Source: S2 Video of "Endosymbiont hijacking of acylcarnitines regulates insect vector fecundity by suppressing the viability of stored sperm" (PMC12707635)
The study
Female tsetse flies (Glossina fuscipes fuscipes) store sperm after mating in organs called spermathecae. Some flies carry the maternally transmitted bacterium Spiroplasma (strain sGff). The authors study how infection relates to fly lipid metabolism, stored sperm and fecundity.

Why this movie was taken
It shows sperm from the spermatheca of an infected (sGff+) female; a companion movie shows sperm from an uninfected (sGff-) female. In this experiment, females were mated with Spiroplasma-free males. Spermathecae were removed 72 h or 14 days later (which one applies here is not stated), placed in HEPES-buffered saline, teased open with a fine needle, and sperm were left to exude for 1 min. Single panel, inverted microscope, 10x phase contrast, colour camera. No fluorescent marker is described; the colours are not reporters. Recorded at 30 frames per second; 91 frames, about 3 s if the file keeps that rate. No clock or scale bar.

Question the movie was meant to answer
How do the tails of sperm released from the spermatheca of an infected female move, and how fast do they beat?

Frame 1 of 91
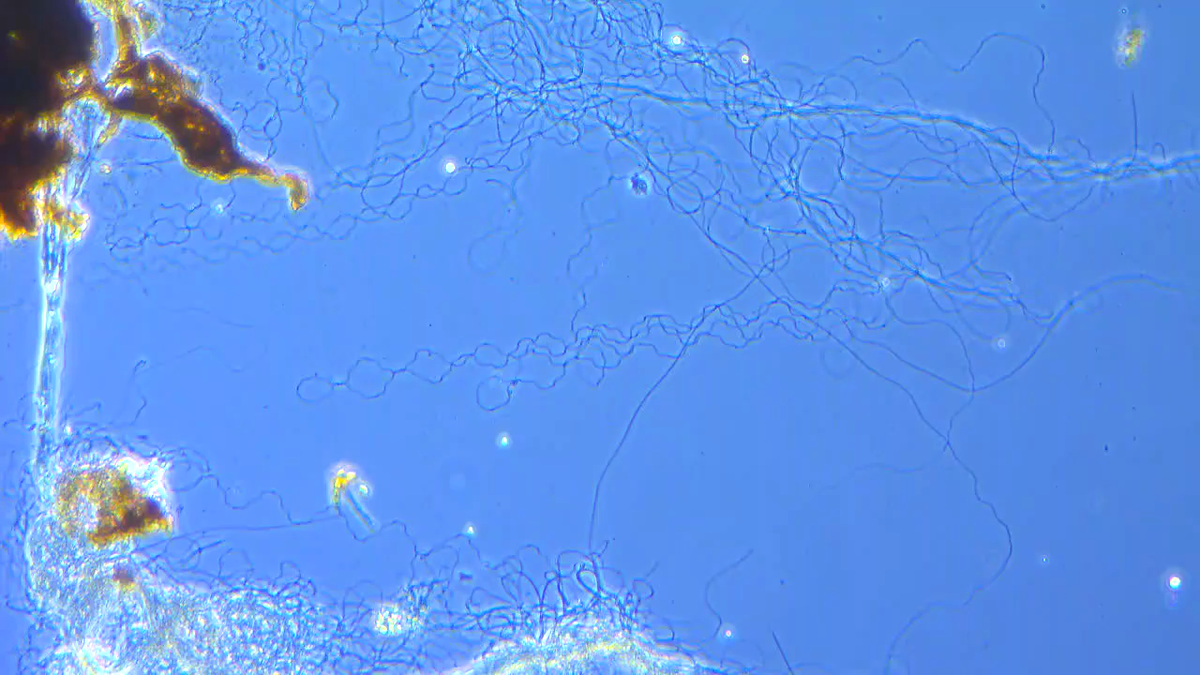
Sperm that a Spiroplasma-infected tsetse female had been storing have spilled from her opened spermatheca into saline. The dark amber fragments are probably torn pieces of its pigmented wall, with the dense fibrous mass beside the lower fragment probably sperm still packed together. Phase contrast shows the sperm as long, hair-thin threads, mostly flagellum.

In insect sperm generally, dynein motors powered by ATP slide the axoneme's microtubules, and bends travel along the tail. Tsetse females keep sperm from few matings and fertilise usually one egg per reproductive cycle, so stored sperm must stay functional for weeks, probably supported by spermathecal secretions. Because the males here were Spiroplasma-free, an infection effect on these sperm would most likely act through the female, perhaps through the storage environment or her lipid supply. The bacteria themselves cannot be made out at this magnification.

The sperm are now partly dispersed: some remain aligned in thick cables, others fan out singly. Many tails hold regular, repeated bends, and where neighbouring wavy tails cross they appear to form chains of loops; others lie nearly straight. Such bends are consistent with beating, but a still cannot separate active waves from passive coiling. The next frames must show whether bends travel, and how often.

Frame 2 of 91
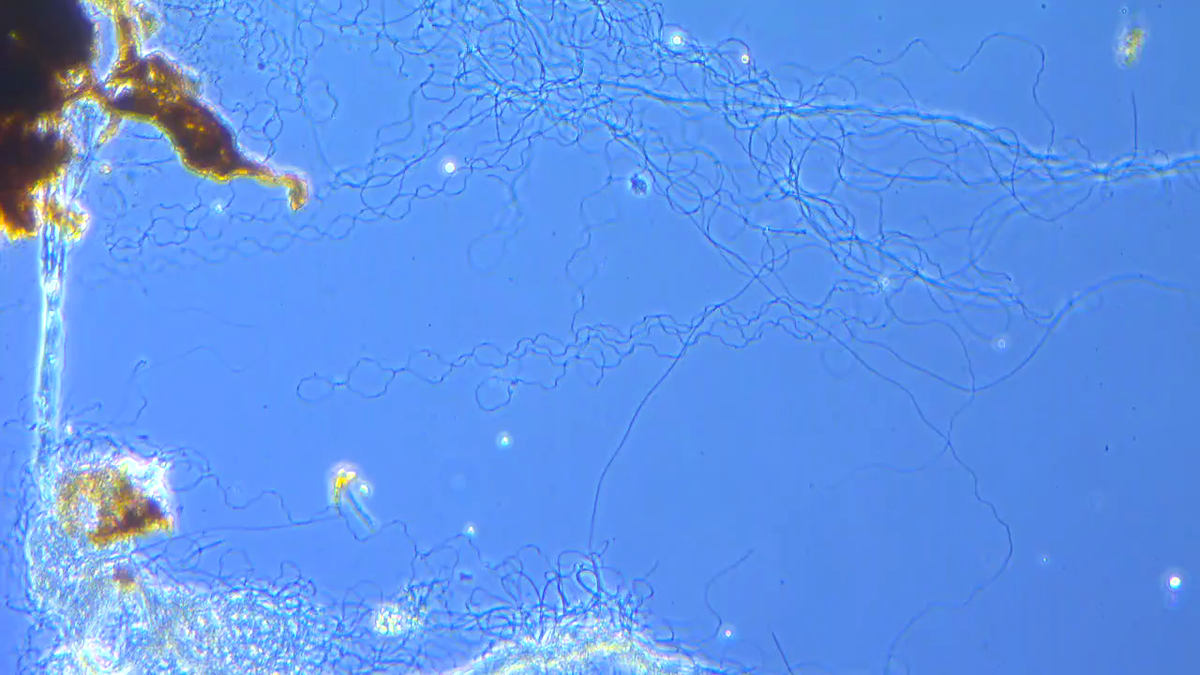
At least two sperm are already moving their free ends, within about 1/30 s if the file keeps its recording rate. On the thick cable, a short hooked end has flattened toward the bundle, while the straight end next to it stays still. Between the two chains, the hooked free end above a small round loop has begun to swing upward. Whole-field drift is negligible and the straight neighbour does not move, so dynein-driven bending is the likeliest cause, although release of stored tension could also move an end once.

Most other sperm show no clear change: the looped chains beside the torn spermathecal wall and the long, straighter tails keep their shapes. Small bends on those chains cannot yet be followed, because over one interval a slow wave would advance only a small part of a wavelength and a compressed frame can hide it. Whether the chains hold static curvature or carry slow waves needs a longer interval.

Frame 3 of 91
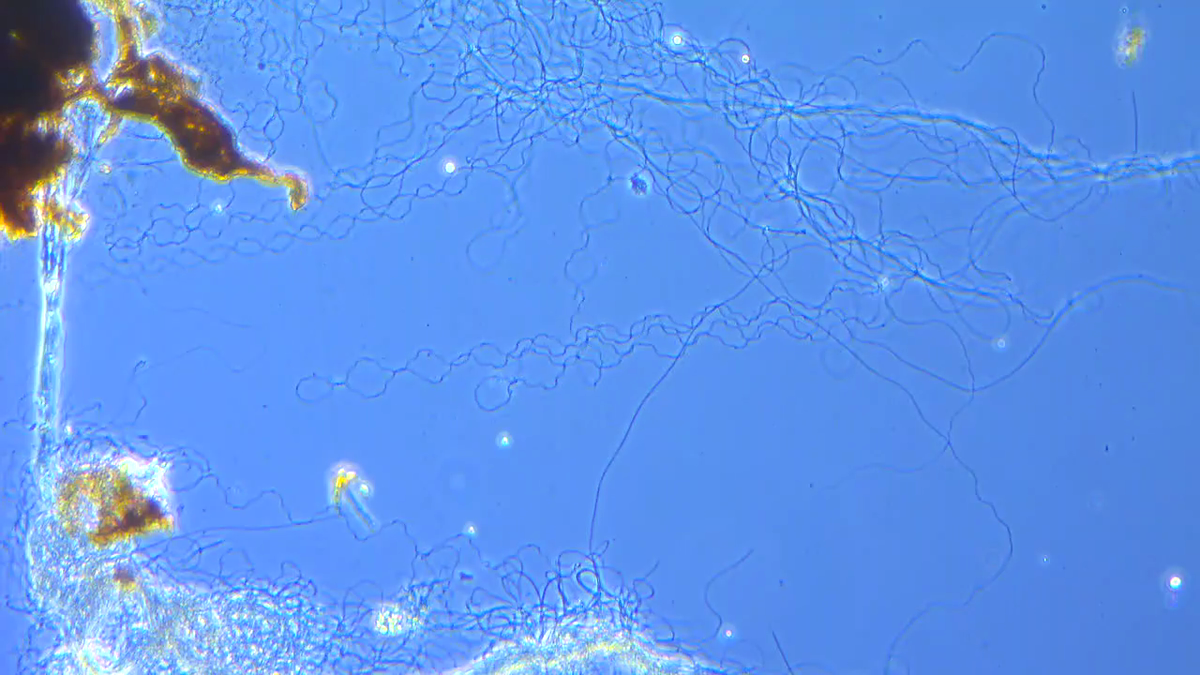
The active free ends keep moving. On the thick cable, the hooked end has folded down into the bundle, completing its collapse in about 1/15 s from the first frame, and its straight neighbour is unmoved. Between the two chains, the free end above the small round loop has swung further up. An end that sweeps this far in so short a time fits quick dynein-driven bending, or a sudden release from the bundle; one stroke cannot separate them.

The chains beside the torn spermathecal wall and the straighter tails still show no bend travel that can be told from compression noise. Their stillness limits only the large loops: several beats per second in small bends riding on those loops could pass unseen over this interval. Activity therefore already differs between neighbouring tails in the same saline. This cannot be blamed on Spiroplasma, since dissection or saline could also quiet some sperm.

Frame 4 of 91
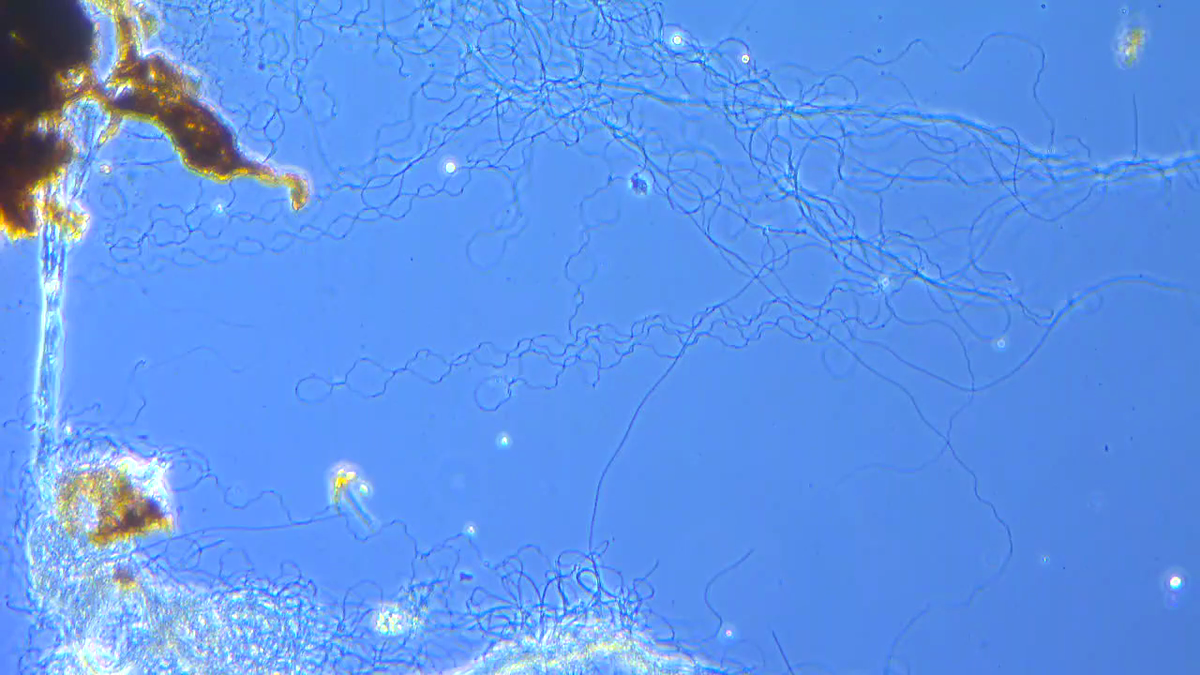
Motion is now visible in a looped chain as well as at free ends. In the shorter chain just below the long one, the small bends along its lower strand and in neighbouring tails have shifted, while the large loop they ride on keeps its outline. This separates two levels of curvature: large loops that persist, and small bends that move along the tail, which is what a dynein-driven wave would do.

Between the two chains, the free end above the small round loop has swung up until it meets the chain above it, about 1/10 s after the first frame if the file keeps its rate. The long, straighter tails remain quiet.

The persistence of the large loops therefore says little about beat rate, because the beat is carried by much smaller bends. Adhesion and tangling may hold the loops while still allowing bending within them. No rate can be read until one small bend has repeated.

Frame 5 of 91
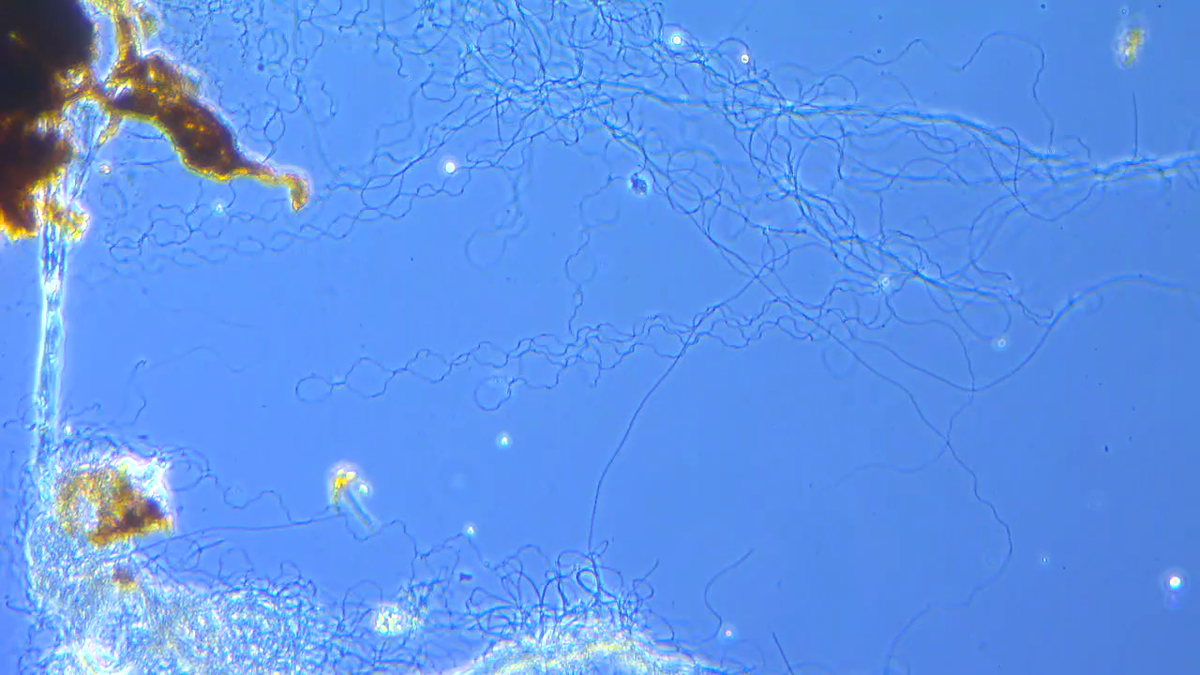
The sperm change little since the last note, but over the 0.13 s since the first frame, if the file keeps its rate, the slow beat is becoming readable. On the shorter chain, the small bends along the lower strand have moved part of a wavelength from the end loop toward the base of the chain. A shift of this size would fit a few beats per second, provided the wave is not so fast that the camera skips whole cycles.

The chain's large loops and crossings stay put. Crossing tails need not be still for this: small waves can run along both while contact, tangling or the folded shape holds the larger loops. The free end between the two chains rests across the chain above, and the hooked end on the cable stays folded into the bundle. Dynein sliding is therefore active in some tails and not visible in the straighter ones, with the cause of that difference unresolved.

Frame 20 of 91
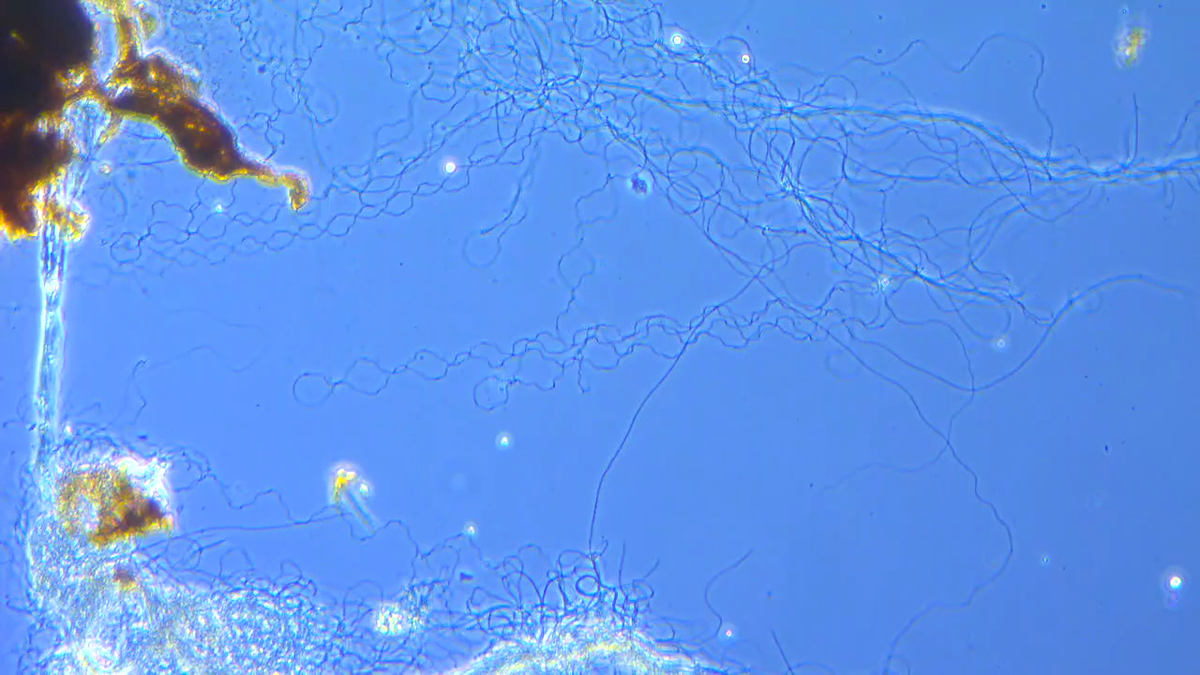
Some of the sperm are clearly beating. On the shorter chain, small bends travel along the lower strand from the end loop toward the base; successive crests are roughly 9 to 11 frames apart so far, about 3 Hz if the file keeps its rate. These bends ride on a large loop that hardly changes, so the beat is a small travelling wave rather than the opening and closing of loops.

Free ends move in larger sweeps. Between the two chains, the hooked end has swung down and now lies along the other limb. At the edge of the dense sperm mass an upright end has sprung out, and another hangs below the long chain. The slender looped tail descending to that chain has also shifted sideways.

The long chain's end loop is rounder and has crept outward slightly. Its rounded end suggests one tail folded back and entwined with itself, rather than two sperm. The long, straighter tails still show no travelling bends, so activity is uneven.

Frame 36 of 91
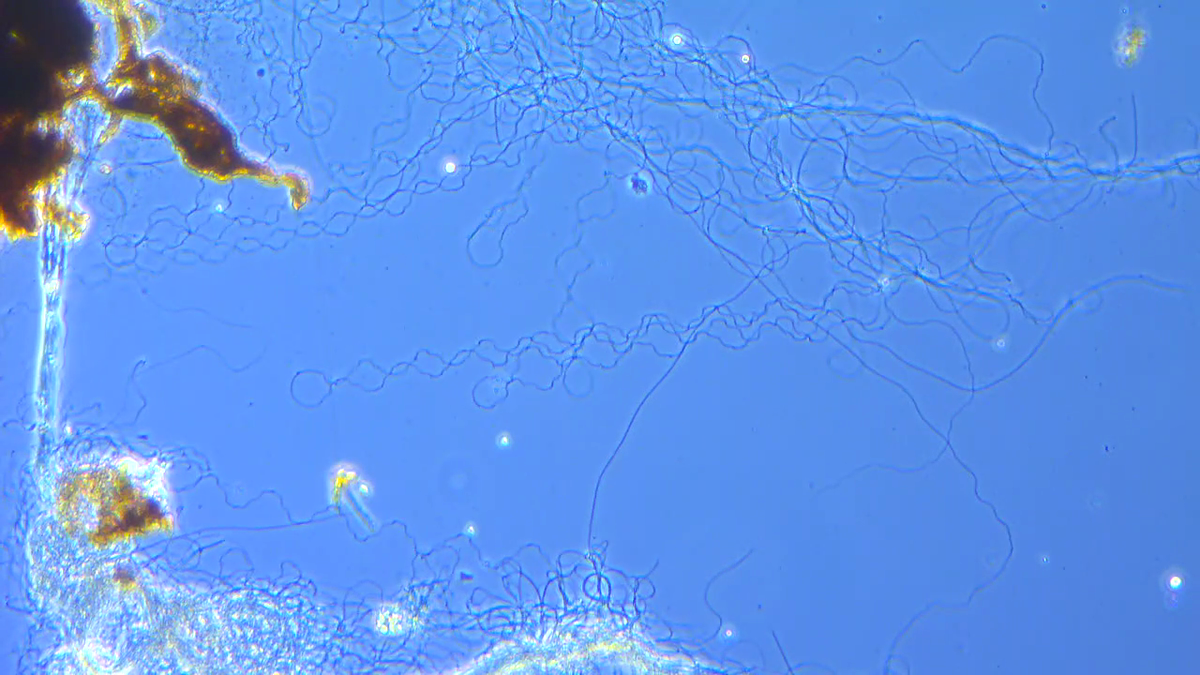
The active sperm keep beating, and a few free ends reshape strongly over this half second, if the file keeps its rate. On the shorter chain the small travelling bends continue, now averaging a little over 3 Hz from the first crest. Between the two chains, the tail that ended in a small round loop has opened into a long hairpin with separated limbs. Below the long chain, the end that hung down has curled into a rounded loop. On the thick cable, a bent free end now stands beside the straight one.

Fine suspended particles drift slowly and steadily, so there is some flow in the saline, but a steady drift would not make tails curl, sweep and carry repeated waves. Dynein-driven bending is the best explanation for those.

The hairpin supports the view that a tail can fold back on itself, as in the looped chains. The long, straighter tails stay quiet, perhaps through lower ATP supply, restraint in tangles or damage.

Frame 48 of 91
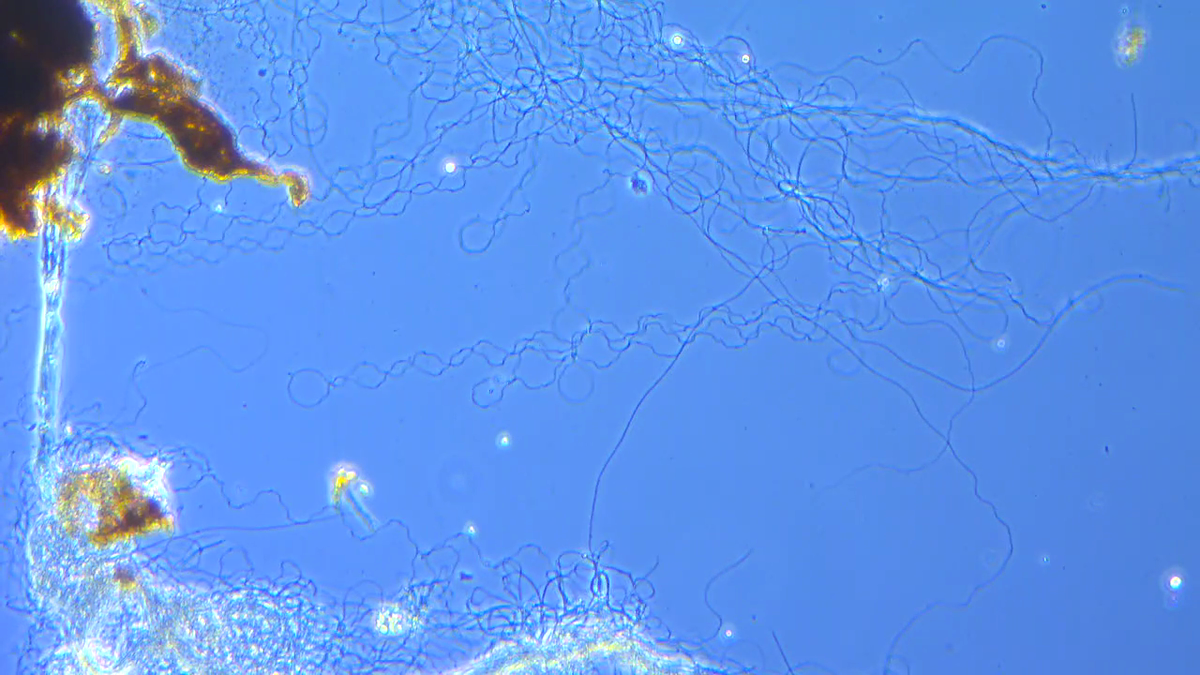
The active sperm keep bending, with slow reshaping of free ends laid over the faster beat. Between the two chains, the hairpin's limbs have drawn together and cross again, restoring a rounded end loop like the one it had before it opened. This return makes one-way elastic release less likely and favours active bending. In a folded tail, bends running along both limbs would alternately separate and cross them, which may be how the looped chains form.

The opening and closing is not itself the beat. On the shorter chain, small bends have now passed repeatedly at about 3.5 Hz, if the file keeps its rate, so the tail beats several times while a free end changes its large shape once.

At the thick cable, the bent free end has shortened to a stub at the bundle while its straight neighbour stays put, so bundling alone does not silence sperm. The long, straighter tails persist, and the long chain keeps its course while its end creeps outward.

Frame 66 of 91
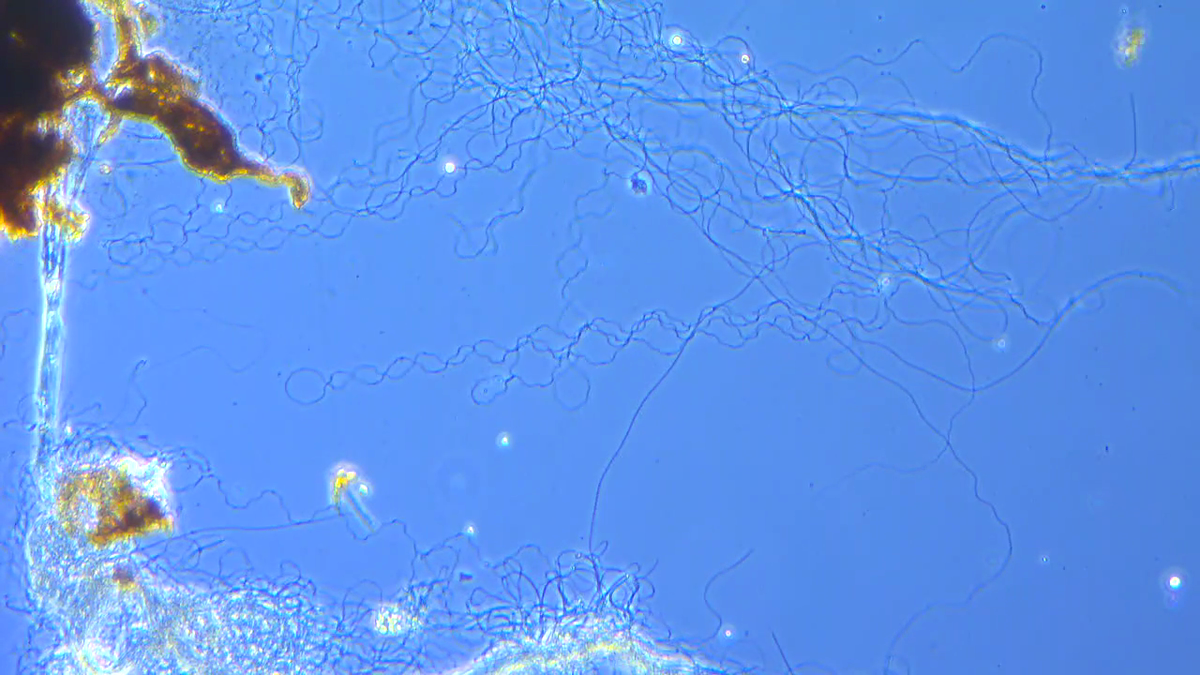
The active sperm keep bending, and the tail between the two chains shows that it has a free end. Since the last note its rounded loop has been squeezed flat and opened again, and in the last 0.13 s or so, if the file keeps its rate, a tip has sprung free and swung outward, leaving a U-shaped bend with separated limbs. What looked like a closed hairpin was at least partly a curled free end lying over another limb. Such sudden release and sweep could combine active bending with the slipping of one tail off another.

The small beat continues on the shorter chain, averaging a little under 4 Hz since its first crest. The slower openings and closings of free ends are changes of overall shape, not single beats.

Tails at the fringe of the dense sperm mass have been drawn into new shapes, showing activity beyond these cells. The long, straighter tails and the straight end on the cable hold still. No sperm swims free, probably because most are folded or held in tangles.

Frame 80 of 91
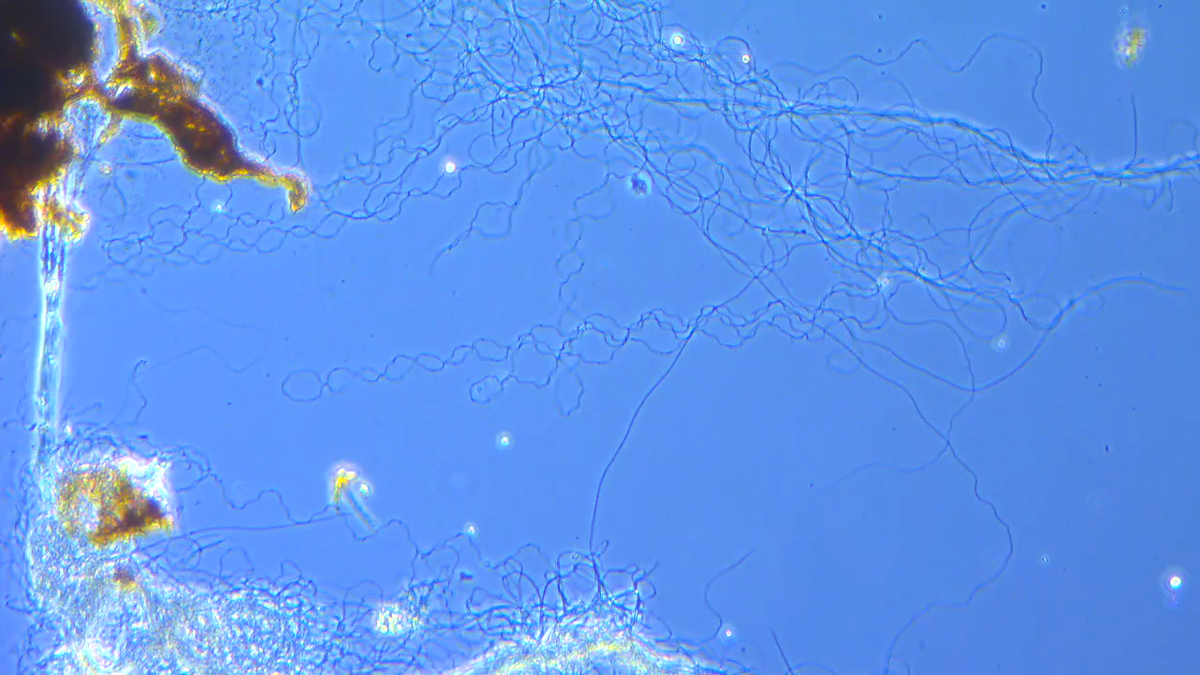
The active sperm keep bending, and the tail between the two chains changes its overall shape quickly. The free tip seen at the last note swung down alongside its neighbour, so that by about 0.33 s later, if the file keeps its rate, the limbs lay pressed together as a narrow, nearly straight end. Over the next 0.13 s a loop widened just behind that end. Bends moving along both limbs could produce this squeezing and widening; the narrow end is probably two tail lengths lying side by side.

The shorter chain keeps its small travelling bends, still near 4 Hz, so its beat is steadier than these large, irregular sweeps.

The long chain's rounded end loop has become oval and the loop hanging beneath it has narrowed. Its end keeps creeping outward, in the same direction as the fine particles drift nearby, so flow, uncoiling and weak thrust could all contribute. The long, straighter tails persist, and tangling probably restrains most sperm.

